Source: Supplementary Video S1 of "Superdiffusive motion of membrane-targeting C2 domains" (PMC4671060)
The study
The authors follow single membrane-binding protein domains on an artificial supported lipid bilayer (phosphatidylcholine and phosphatidylserine, 3:1, on a clean glass coverslip) and compare their motion with analytical theory and numerical simulations. There are no cells in the preparation.

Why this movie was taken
It is the original data behind the figure of example trajectories. The protein is the C2A domain of synaptotagmin 7, purified from E. coli and labelled with the dye Atto-565; bright spots on the dark background are the fluorescence of labelled protein. Protein was added at 75 pM in a calcium-containing buffer and was not washed out, so it remains in the solution above the bilayer. Single panel, home-built objective-type TIRF microscope (561 nm excitation, EMCCD camera), which mainly shows fluorescence close to the coverslip. 20 frames per s, continuous illumination; 200 frames, about 10 s. No clock or scale bar is visible in the frames supplied, and the pixel size is not stated.

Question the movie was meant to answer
How do individual C2A molecules move on the bilayer over time, and do they all behave in the same way?

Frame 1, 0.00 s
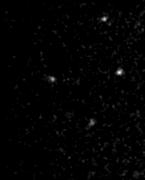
The isolated C2A domain of synaptotagmin 7 is docking onto a fluid lipid bilayer from a very dilute solution. In the whole protein, C2A helps couple a rise in calcium to membrane fusion. From other work, calcium ions bind in loops at one end of the domain, bridging to anionic lipids such as phosphatidylserine and letting hydrophobic loop residues dip into the headgroup region. This hold is reversible, so a bound domain should drift laterally, slowed mainly by drag from the lipids it engages, until it lets go. Here the domain lacks its transmembrane anchor and has no cell around it, so membrane contact alone should set its motion. The experiment asks whether every molecule drifts alike.

At the start, the bilayer is sparsely occupied: four well-separated Atto-565 spots stand clearly above the faint speckle, as expected at 75 pM, so each can be followed individually. Each is probably one bound domain, since free protein crosses the thin illuminated layer too fast to form a sharp spot in one frame. The lowest spot is dimmer and irregular, perhaps smeared by movement during exposure, while the brightest is compact. Uneven illumination, noise or more than one dye could also explain such differences, and one frame cannot reveal mobility.

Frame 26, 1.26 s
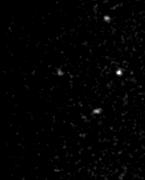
Three of the C2A domains are diffusing on the bilayer, while the brightest has stayed fixed. The top, left and lower domains take steps of varying length and reverse direction. The left one wanders up and down before ending nearer the centre, and the lower one doubles back as it moves upward. They share no heading, and the fixed spot rules out stage drift, so this looks like thermal motion in fluid lipid rather than flow.

The lower domain alternates between a compact and a smeared spot, supporting the earlier idea of movement during exposure. The bright one probably sits at a bilayer defect or on bare glass, or is a damaged or clumped protein; stillness alone cannot say which, and it also concentrates its light in one place. So not every molecule behaves alike. All four spots persist, suggesting that the mobile domains, if each is the same molecule throughout, hold the membrane for over a second while sliding.

Another molecule stays far less time: a compact spot below and to the right of the lower domain shows at one place at 0.95 and 1.00 s and is gone by 1.06 s. It was probably a brief docking, though bleaching, blinking or a slide in from the nearby edge could look the same.

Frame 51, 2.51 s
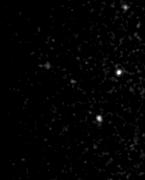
The three mobile C2A domains are still exploring the bilayer by random walk, and the distance a molecule travels says little about where it ends up. The lower domain swings right and down, then turns back and finishes close to where it began. The top one moves up, then right, then partly back. The left one shifts left, lingers for about half a second, then moves up and further left before reversing. Such pauses are expected by chance in a random walk, so they need not mean transient trapping.

The bright domain has still not moved, now for 2.5 s, which makes a lasting attachment more likely than a brief stop. When the lower domain is compact, it comes close to that brightness, so the fixed spot need not be a clump, although both then reach the top of the display range and a larger difference could be hidden. A much dimmer spot keeps reappearing at one place between the left and lower domains. It is barely above the noise in single frames but stands out clearly when the interval is averaged, so it is probably a second, nearly immobile object.

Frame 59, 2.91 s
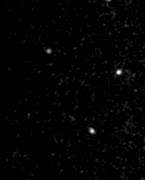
The mobile C2A domains are still diffusing, and the top one shows that a molecule can vanish from the record without leaving the membrane. It wanders left and up to the edge of the field, drops out of sight, then shows again as a sliver at that edge. It probably slid out of view and partly back while bound, though unbinding and a new arrival cannot be excluded.

The left domain first dips, then climbs in uneven steps, while the lower one edges right before moving down and left. The left domain's spot becomes faint and stretched along its path partway through the climb, then compact and brighter again. That favours motion blur within an exposure over bleaching or release.

The bright domain remains fixed through nearly 3 s. The suspected second immobile object is lost in the speckle in most single frames, yet the average over this interval is still brighter at its site, so it is probably a real but very dim attachment.

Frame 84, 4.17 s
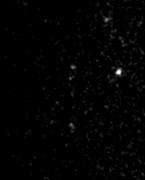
The top C2A domain has returned fully to view, and the three mobile domains continue to drift without a shared heading. The top one lingers as a sliver at the field edge for over half a second, then slides inward as a streak whose direction changes between frames. That near-continuous presence at the edge strengthens the view that it stayed bound, though a replacement from solution is not ruled out.

The left domain moves right, down, then right again. The lower one barely shifts at first, then travels left before slowing, an uneven pace that one diffusion coefficient can produce by chance. Its brief two-lobed shape probably reflects movement during one exposure. At 3.67 s a separate compact spot shows for one frame to the right of the lower domain and slightly below it, probably a very short touch, or a fast molecule caught once.

The bright domain stays fixed beyond 4 s, yet dims briefly and recovers without moving. Fading therefore need not mean blur: dye flicker or noise may contribute to the mobile domains' dimming too. By the end all three are fainter than the fixed one, so motion spreading their light remains likely, with partial bleaching possible if any carries several dyes.

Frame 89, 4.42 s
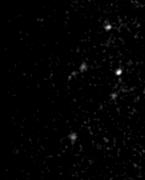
The mobile C2A domains are still diffusing independently, and their brightness now argues against the partial bleaching I suggested last time. The top and lower domains, both dim at the start, become compact and bright again within one frame, whereas bleaching is permanent. When the top one fades again midway, its tail points back along its path, as blur from movement during the exposure would. It works downward, then shifts sideways. The lower one moves down in shrinking steps before jittering, while the left one goes up and right, backs up slightly, then drifts right and down, staying mostly faint and smeared.

The bright domain holds its place. The suspected second immobile object, between the left and lower domains, shows faintly at nearly one site in every frame, as a dim attachment would.

In the last frame a dim spot appears below the fixed domain. It could be a new domain docking from solution, but one frame cannot separate that from a brief touch or noise.

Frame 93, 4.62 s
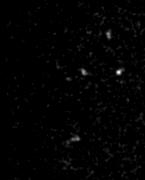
Encounters with the membrane differ in length: the three mobile C2A domains keep their hold, while the dim newcomer below the fixed domain is gone within one frame. That makes lasting docking unlikely there. It was probably a brief touch or noise, as were two other single-frame dim spots near the lower domain, although one fast, smeared molecule could also be missed.

The top domain moves down in steps that happen to lengthen, and after the longest its spot is drawn out along that path, as motion blur predicts. The left one jitters with little net travel, alternating between compact and smeared within 50 ms, while the lower one edges right and slightly down, ending stretched sideways. Such alternation fits varied movement within each exposure, without any change in binding.

The bright domain stays fixed. The suspected second immobile object disappears for two frames and returns at nearly the same site, which fits a dim, flickering attachment near the detection limit.

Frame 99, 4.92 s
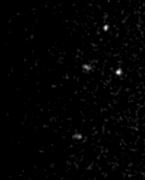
The C2A domains continue to slide on the membrane without letting go, and the left one now hints that the fixed domain is no clump. It first stays put as a stretched spot, climbs for two frames as a broad, dim patch, then turns back down. Late in the interval it becomes compact and nearly as bright as the fixed domain, then smears again 50 ms later. The two may therefore carry similar dye, leaving a single domain caught on a defect or on glass as one likely reading, though uneven illumination and a display that clips both spots limit the comparison.

The top domain drifts left, holds its level, then makes a longer move upward and ends compact. The lower one shifts left, up, down and back right, with little net travel. Nothing separates these paths from independent random walks.

The suspected second attachment is weak in single frames but still present when the interval is averaged. Dim spots near the lower margin appear only briefly, so they may be short touches, passing molecules or noise.

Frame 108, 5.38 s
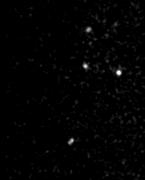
Another C2A molecule touches the membrane briefly and is lost again, while the three established domains keep sliding. From 5.18 to 5.28 s a compact spot, much clearer than the earlier dim flashes, sits above and to the right of the top domain, after a faint trace at 5.13 s. The top domain is visible at the same time, so this is a separate molecule. It stays at nearly one place for about 0.15 s, brightens up to its last frame, and is gone from that site by 5.33 s. Free protein would rarely form so sharp a spot, so it was probably a brief docking from solution, perhaps held in one spot, though bleaching, dye blinking or a sudden fast move could also have ended it.

The top domain works left and slightly down, smears along its path, then moves further left and up. The lower one reverses left and then creeps steadily left and down. The left one hovers within a small area for about 0.3 s yet keeps alternating between compact and smeared, whereas the fixed domain stays compact. That suggests the left one is still jittering, its lack of net travel being chance rather than capture.

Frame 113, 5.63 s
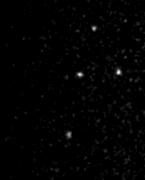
The left C2A domain leaves the small area where it had hovered, which supports chance lingering rather than capture on the membrane. It edges left, makes a much longer step downward at 5.58 s, then moves slightly right and down. The top domain goes left and up, comes back and pauses before a longer move right. The lower one shifts left and down, turns back, then jumps upward at 5.63 s. Independent random walks still account for this mixture of small and large steps.

The lower domain's spot is spread vertically after its jump, as motion blur predicts. Yet the left one stays fairly compact and bright through its longest step, and the fixed domain lengthens slightly late on without moving. I therefore relied too much on spot shape earlier: noise can distort it, and step length between frames does not dictate blur within one.

All four domains remain bound. A dim spot beside the left domain recurs at nearly one site. It is probably the second attachment already seen between the left and lower domains, now slightly up and to the left of where it was at 2 s, which would make it very slow rather than strictly immobile.

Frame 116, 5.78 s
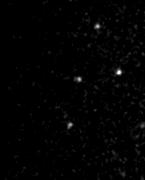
A fifth labelled molecule may be entering the observed membrane while the three mobile C2A domains stay bound and keep diffusing. A sliver shows at the field edge, below and to the right of the fixed domain, at 5.73 s, and a clearer but still dim spot sits just inside it at 5.78 s. That sequence suggests a bound domain sliding in from neighbouring bilayer, though fresh docking or noise remains possible.

The lower domain climbs twice, the second time also to the right, then steps back left. The top one moves up, makes a longer step right, then reverses. Both fade and spread at 5.73 s and sharpen at 5.78 s, while the fixed domain stays bright. This again favours motion blur over bleaching, even if spot shape alone is unreliable. The left one barely moves, then drifts down.

The dim spot beside it holds nearly one site until 5.73 s and fades at 5.78 s, as the same dim, flickering attachment would.

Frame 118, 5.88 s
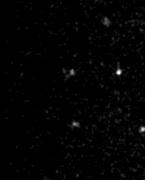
The fifth C2A molecule now looks like a real membrane-bound domain, sitting at the boundary of the observed bilayer below and to the right of the fixed one. It is all but gone at 5.83 s, then returns at 5.88 s slightly lower, compact and much brighter. Noise is now unlikely. It probably slid out of view and back while bound, as I suggested for the top domain earlier, although blinking or a second docking could look the same.

The left domain moves up and left in two steps, and at 5.83 s its spot is stretched along that path, as motion blur predicts. At 5.88 s it has two faint side lobes. The lower lobe falls on the site of the dim attachment, which the domain has now approached, while the other may be blur or noise. The top domain moves right, then up and right, ending faint and spread, while the lower one dips slightly before stepping right.

The fixed domain keeps its place; the faint tail above it is probably noise, or a passing molecule.

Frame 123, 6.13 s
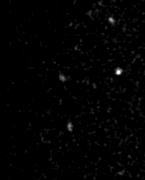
The fifth C2A molecule appears to have slid out of the observed bilayer. The field edge cuts it to a sliver at 5.93 s, and from 5.98 s it is gone, an order that fits a bound domain drifting outward. Its loss therefore need not be unbinding, though release or bleaching after 5.93 s would look the same.

The left domain first steps up and right, then turns left, moves farthest at 6.03 s and continues downward. Its spot at 6.03 s is elongated roughly along that path, while later it is dim and broad. At 5.93 s the outer side lobe has vanished, so it was probably blur or noise, while a trace of light remains at the site of the dim attachment. The top domain edges upward, then steps right, and the lower one goes left, briefly reverses, and moves left again. These uncorrelated paths still fit thermal diffusion.

The fixed domain remains in place beyond 6 s. The faint tail above it recurs at 5.98 s, which makes a passing molecule less likely.

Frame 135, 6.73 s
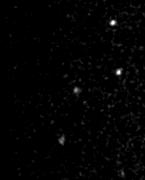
The mobile C2A domains keep sliding while bound, and the top one gives a better brightness comparison with the fixed domain. At 6.73 s the top domain becomes compact and about as bright as the fixed one. Both lie in the more strongly speckled, probably better-lit part of the field, so this comparison is fairer than the earlier one with the left domain. They may carry similar dye, which would leave a defect or bare glass as the likelier cause of immobility, but both reach the top of the display range, so a brighter clump could still be hidden.

The left domain climbs to the right, falls back, then makes a long move right and down. At 6.63 s it is two-lobed along that path, as motion during one exposure would produce. The lower domain travels left and down in shrinking steps, then jitters from about 6.43 s; chance can explain this slowdown without trapping.

Near the lower margin, a dim spot seen at 6.13 s recurs at nearly the same site at 6.53 and 6.73 s. It stays close to noise in single frames but adds up at one place across the interval, so it is probably a weak immobile attachment rather than separate touches.

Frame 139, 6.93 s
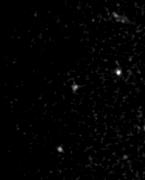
The mobile C2A domains stay bound, and the top one either covers unusual ground within a single 50 ms exposure or meets another molecule. It steps right and up twice, barely shifts, then at 6.93 s becomes a long, faint streak across its previous site. The streak has two bright parts nearly three times as far apart as a typical 50 ms step. Ordinary diffusion would rarely spread one domain that far, so a second molecule crossing nearby is a real alternative. Its dimming at 6.83 s, while still small, is not explained by spreading and may reflect dye flicker or noise.

The left domain moves down, then retraces its path upward, while the lower one drifts left and down before swinging right. Their paths remain uncorrelated, and the fixed domain holds its place.

The dim attachment near the lower margin stays weakly present, and a separate dim spot above it moves upward over the last frames, perhaps a fast passing molecule or unrelated flashes. A sliver at the field edge, below and to the right of the fixed domain, may be the fifth molecule returning or another arriving.

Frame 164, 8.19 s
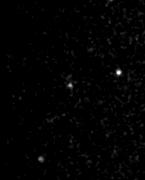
The C2A domains keep their grip while sliding, and the top one is again drifting out of the observed bilayer rather than visibly letting go. It moves up in stages with sideways reversals, meets the field edge by 7.79 s, slips left along it and is a faint sliver at 8.19 s. After the long streak at 6.93 s, only one compact spot remains, near the streak's upper left end, which fits one fast-moving domain but equally a brief visitor that has gone.

The molecule at the edge below and to the right of the fixed domain comes partly into view at 6.98 and 7.03 s, disappears, and returns brightly at 7.39 s before being lost again by 7.49 s. A bound domain wandering across the boundary would do this, though different arrivals cannot be excluded.

The left domain swings right and left, climbs, then drops back, with little net travel. The lower one drifts left and down, doubles back, then goes left again. If each is the same molecule throughout, it has stayed bound for about 8 s. From other work, synaptotagmin 7 responds to calcium changes more slowly than synaptotagmin 1, and hydrophobic residues in its C2A and C2B loops slow its release from liposomes (PMC10681989), which fits a firm hold.

The fixed domain stretches at 7.99 s and is round again at 8.19 s without relocating, so it remains held. The weak attachment near the lower margin also persists.

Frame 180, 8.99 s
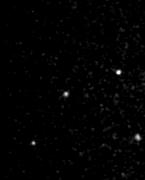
Lateral sliding appears to be exchanging C2A domains between the observed patch and the surrounding bilayer, with brief docking alongside it. The top domain brightens slightly within view, moves right along the field edge, and is cut to a sliver again at 8.59 s before vanishing by 8.74 s. It probably drifted out while bound, though release or bleaching at the edge cannot be excluded. Meanwhile another molecule appears as a sliver at the edge below and to the right of the fixed domain, stays partly cut off for about 0.25 s, then moves fully inside by 8.99 s. That gradual entry favours sliding over fresh docking. It may be the fifth molecule returning, but identity is lost out of view. At 8.54 s a compact spot well below the fixed domain shows for a single frame, with other flashes nearby until 8.69 s; these are probably very short dockings, or one fast molecule seen intermittently.

The left domain moves right, then back and up as a two-lobed spot, before drifting down and staying compact. The lower one travels up and left, fading to a smear at 8.44 s, then slows and turns right, sharpening again. The fixed domain remains held, so mobile and immobile behaviours still coexist at nearly 9 s.

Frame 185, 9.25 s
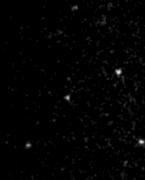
The molecule that entered near the field edge, below and to the right of the fixed domain, now behaves like another mobile, membrane-bound C2A domain. It moves up, stays near one level from 9.05 to 9.15 s, then turns down and takes its longest step, down and outward, by 9.25 s. At 9.10 s it is about as bright as the fixed domain nearby, so the latter need not be a clump, although both reach the top of the display range.

The left domain drifts right and down, then steps back left. The lower one edges right before moving left and finally down. It is dim from 9.05 to 9.20 s, even when it barely shifts, and recovers at 9.25 s. That excludes permanent bleaching, but leaves blur within exposures, dye flicker or noise.

A dim, two-lobed spot appears near the upper margin at 9.25 s. It lies more than twice as far from where the top domain left as a mobile domain typically travels in that time, so it is unlikely to be that domain returning. A new docking or a dim attachment is likelier, though one frame cannot tell, nor fully exclude noise.

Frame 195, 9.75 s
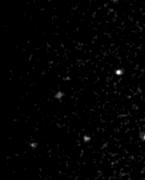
Both routes onto the observed patch, sliding and docking, may now be in view. At 9.75 s a compact spot, about as bright as the lower domain, stands well inside the field, to that domain's right, where nothing stood out 0.1 s earlier. A C2A domain sliding in should have left a trail from the edge, so this is probably fresh docking from solution, though one frame cannot show that it will stay.

The molecule at the edge below and to the right of the fixed domain is cut off, comes back inside at 9.40 s, shrinks to a faint sliver, disappears at 9.60 s and shows again as a sliver slightly higher. One bound domain wandering across the boundary explains this most simply.

The left domain hovers with little net travel. The lower one drifts right and down until 9.60 s, then climbs, while the fixed one stays put. The spot near the upper margin has faded by 9.35 s. A new dim spot appears well above the left domain at 9.35 s and recurs at nearly one site, so it may be a weak attachment. Faint slivers at the upper edge from 9.55 to 9.65 s, close to where the top domain left, could be that domain still nearby, but its return remains unproven.

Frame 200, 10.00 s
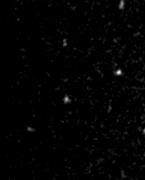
The C2A domain that seemed to dock from solution does not stay, showing that membrane encounters range from fleeting to long-lasting. It is compact at 9.75 s, becomes a broad, dim patch slightly farther right and up at 9.80 s, and is gone by 9.85 s. It probably let go, though blinking, bleaching or motion too fast to image could also hide it.

Near the upper margin, a molecule grows from a cut-off sliver to a full spot by 9.95 s, then stretches back toward the edge. This gradual entry, near where the top domain left, favours sliding in and makes its return plausible but unproven. The molecule at the other edge comes in brightly at 9.85 s, then is cut off again.

The left domain steps right, pauses, then moves down; the lower one climbs left before turning right, its final spot drawn out sideways as blur predicts. With the fixed domain still held after 10 s, the molecules clearly do not all behave alike: most wander independently, one is immobilised, and some stay only briefly.

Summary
The isolated synaptotagmin 7 C2A domain holds the membrane loosely enough to slide yet firmly enough to stay for seconds. From other work, calcium lets synaptotagmin C2 domains bind anionic lipid and dip their loops into the bilayer (PMC10681989), so drag from those lipids should limit diffusion. At 0 s, four well-separated bright domains, probably single molecules, are present. The left and lower ones wander with frequent reversals and are still there at 10.00 s, apparently bound throughout. The top one also wanders, spreads into a streak at 6.93 s, and reaches the field edge before vanishing by 8.74 s; a molecule entering nearby by 9.95 s may be its return. The brightest never relocates. Other molecules come and go at the edge below and to the right of it from 5.73 s, probably by sliding across the boundary. Compact spots well inside the field near 5.2 s (about 0.15 s), at 8.54 s and at 9.75 s soon vanish, probably brief dockings. Averaging frames also reveals several dim stationary sites, such as one near the lower margin throughout. One dim object, first seen between the left and lower domains, creeps only a short way in 10 s. Membrane binding alone therefore supports both sliding and exchange.

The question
Individual C2A domains mostly move as independent, irregular random walkers, and they do not all behave alike. The mobile ones do resemble one another: the left, lower and top domains have typical 50 ms steps within about 15% of each other, their mean squared displacement grows roughly in proportion to time up to 1 s, and their pauses are no tighter than a random walk gives by chance. The left and lower domains' steps are uncorrelated. This fits one shared diffusion rate, within the wide uncertainty of three tracks. The brightest domain's apparent mean squared displacement is about 1% of theirs and does not grow, so it is immobile, and stage drift is negligible. Brief visitors are a further class, but bleaching or blinking could end them. Without a pixel size the movie gives no absolute diffusion coefficient, and so few tracks cannot exclude a small departure from simple Brownian motion.

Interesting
First, the immobile domain is matched in displayed brightness by the top one at 6.73 s, so it may be a single molecule caught at a defect or on glass rather than a clump. Both reach the top of the display range, so confidence is low. Counting bleaching steps in unclipped data and mapping defects with a labelled lipid would test this.

Second, visits last either about 0.05 to 0.15 s or many seconds. Brief ones may be incomplete docking, perhaps with too little calcium or phosphatidylserine engaged. The one near 5.2 s scarcely moved, so it may instead have touched a defect. Confidence is low, with so few events. Dwell times measured across calcium and phosphatidylserine levels, repeated at several laser powers, would separate release from bleaching.

Third, the top domain dims at 6.83 s and becomes a long streak at 6.93 s. Ordinary diffusion at its usual rate should spread a spot that far in only about one exposure in a thousand, so a second molecule crossing, or a briefly loosened hold with less lipid drag, are alternatives; with several hundred exposures recorded, chance remains possible. Confidence is low. Faster stroboscopic imaging and step-length distributions, compared with loop mutants that insert less deeply, would test for a second, faster state.

